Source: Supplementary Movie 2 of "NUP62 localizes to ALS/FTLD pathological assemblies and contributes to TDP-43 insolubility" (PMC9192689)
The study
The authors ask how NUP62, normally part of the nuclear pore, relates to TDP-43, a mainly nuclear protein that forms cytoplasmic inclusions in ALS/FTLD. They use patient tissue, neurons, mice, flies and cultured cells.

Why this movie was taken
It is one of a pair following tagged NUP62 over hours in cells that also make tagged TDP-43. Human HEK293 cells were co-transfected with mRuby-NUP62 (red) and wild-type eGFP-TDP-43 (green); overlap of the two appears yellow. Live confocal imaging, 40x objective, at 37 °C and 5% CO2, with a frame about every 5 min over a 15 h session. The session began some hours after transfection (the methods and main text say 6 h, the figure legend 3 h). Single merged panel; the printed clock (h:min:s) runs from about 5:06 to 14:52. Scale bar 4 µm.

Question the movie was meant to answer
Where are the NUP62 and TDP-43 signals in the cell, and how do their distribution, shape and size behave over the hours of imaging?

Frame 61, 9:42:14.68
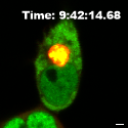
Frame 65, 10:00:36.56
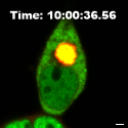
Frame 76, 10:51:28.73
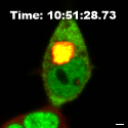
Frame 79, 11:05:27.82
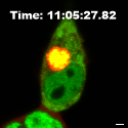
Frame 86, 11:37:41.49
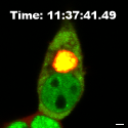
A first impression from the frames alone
The assembly separates into a NUP62-rich shell around a serrated mixed core, and late widening is in NUP62 only. The frames show a NUP62-richer edge by about 9:30. It is thin around 10:00 and a broad, nearly continuous shell after about 13:10. Per the notes, the TDP-43-rich core peaks near 9.9 µm around 11:15 and then falls to about 8.7 to 9 µm, while the NUP62 outline reaches 12 to 13 µm. Established knowledge: layered condensates can arise from differing affinities or surface tensions, or when new material cannot enter a set core. Inference: here the core may have arrested, so newly made NUP62 adds outside it while TDP-43 returning to the nucleus leaves little to co-deposit. If so, the radius partly records the order of deposition. Alternatives are display saturation, broader red blur, slow mRuby maturation and an off-centre slice. Saturation and blur should give an even shell, but its width varies from side to side (13:14, 13:42).

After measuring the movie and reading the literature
Red shell can arise from red overexposure alone
In the single cell filmed, a red NUP62 rim appears to grow around the NUP62/TDP-43 clump, but brightening the red of earlier frames of the same clump makes a rim at least as wide and as uneven, so the movie does not show that the two proteins separate into layers.

The test that would settle this, unclipped raw channels with z-stacks or pulse-labelled NUP62, cannot be run here. What follows concerns one body in one cell.

When HEK293 cells make tagged NUP62 and tagged TDP-43, some form a large angular cytoplasmic body. The first reader saw it separate into a NUP62-rich shell around a mixed core. I asked whether that is a layer or a property of the display.

As pixels, the change is there. By the movie's scale bar, the red outline widens from 9.8 µm (frames 21-40) to 13.2 µm (116-128), while the bright green core stays near 8-9 µm; the rim grows from about 1 to 2.3 µm. From frame 70, red area rises and green area falls slightly, and the channels are aligned to half a pixel.

The meaning is not secure. Red is clipped from about frame 11 and green is clipped in the core. Cytosolic red meanwhile rises about fourteenfold and green about two-and-a-half-fold. TDP-43-free droplets in Movie 1 show an optical red tail falling 2.3-2.7-fold per pixel, so a brighter body gains a wider clipped outline without changing composition.

I tested this with no fitted number: the red of earlier frames was multiplied by the measured rise in cytosolic red and re-clipped. All five template groups from frames 6-50 give a rim of 3.8-4.7 px, against 3.7 observed; templates from frames 21-50 give red areas of 530-571 px, against 550. Unevenness is also matched (0.9-1.7 against 1.1 px), so it cannot rule out saturation. Background rise alone is not enough (1.4-2.3 px). That the body's own red rose in step with the cytosol is inference.

Several results point the other way. The full null overshoots the green-poor area (126-153 against 85 px). Uniform-composition fits worsen with time. Green at equal red differs between sides of frame 113. FRAP shows both proteins immobile over two minutes, which suits surface deposition. These keep a real layer possible, at about one in five. Movie 3, the only other mixed inclusion, shows no continuous red shell and has TDP-43 tufts at its edge.

Fig. 5a shows this cell with the green body smaller than the red, without comment; the paper measures NUP62 only. The nearest paper opened, PMC9733332, finds TDP-43 lacking its prion-like domain around Nup62 inclusions, the opposite order.

Verdict: the rim is a real display change, most likely made by saturation; layering is unproven.

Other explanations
1. Real TDP-43-poor NUP62 layer by later deposition on an arrested core, about 22%. For: FRAP immobility; cytosolic red/green rises several-fold, so later additions would be redder; red area rises while green falls; worsening uniform fits, 0 to 79 unexplained px. Against: saturation suffices; no continuous shell in Movie 3. A red edge that brightens because NUP62 alone is added there would look the same as the artefact. 2. Liquid demixing, about 3%. Against: static angular body, FRAP-immobile. 3. Off-centre slice or out-of-focus light alone, about 7%. For: no z-stack; lobes come and go between frames. Against: steady trend over 70 frames. 4. Channel shift: rejected as main cause, at most 0.5 px mean offset, though line jitter shows at frame 121.

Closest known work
PMC9192689 (source, opened): same cell; co-assembly and immobility, no layering described. PMC9733332 (opened): nearest; HEK293T cells with Nup62-mCherry, TDP-CTF and TDP-43 mNLS co-aggregate with Nup62 through the prion-like domain, while sTDP lacking it accumulates AROUND Nup62 inclusions: same protein pair, opposite order, immunofluorescence not time-lapse. PMC8368079 (opened): yeast mutant huntingtin inclusions have a stable core that nucleates growth; one component, no second-protein shell. PMC10849624 and PMC12688062 (search abstracts only, not opened): TDP-43 demixing inside stress granules; multiphase TDP-43/Hsp70. What would be left as new, if real, is a NUP62 layer outside a mixed core forming over hours; this movie does not establish it.

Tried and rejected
Uniform-composition fits: rms 16 to 61 and unexplained pixels 0 to 79 of 569 with blur limited to 0.9 px, which favours a real shell; not accepted as proof because green cytosol texture and a dark surround sit at the rim and looser blur absorbs part of the misfit. Edge slope (red 88 to 54 per px; synthetic bodies) also favoured a shell; not accepted because Movie 1 tails are near exponential, so slope scales with height above a rising background. First null from frames 3-5 with a chosen factor of 10-15 (rim 3.4-4.1 px but red area only 334-420 px) replaced by the no-free-parameter null. Templates after frame 50 were run but not counted, since they may already hold a rim. PSF from puncta unstable in the main movie, not used. Core shrinkage: 245 to 208 px, slice scatter 7-25 px; focus or bleaching not excluded.

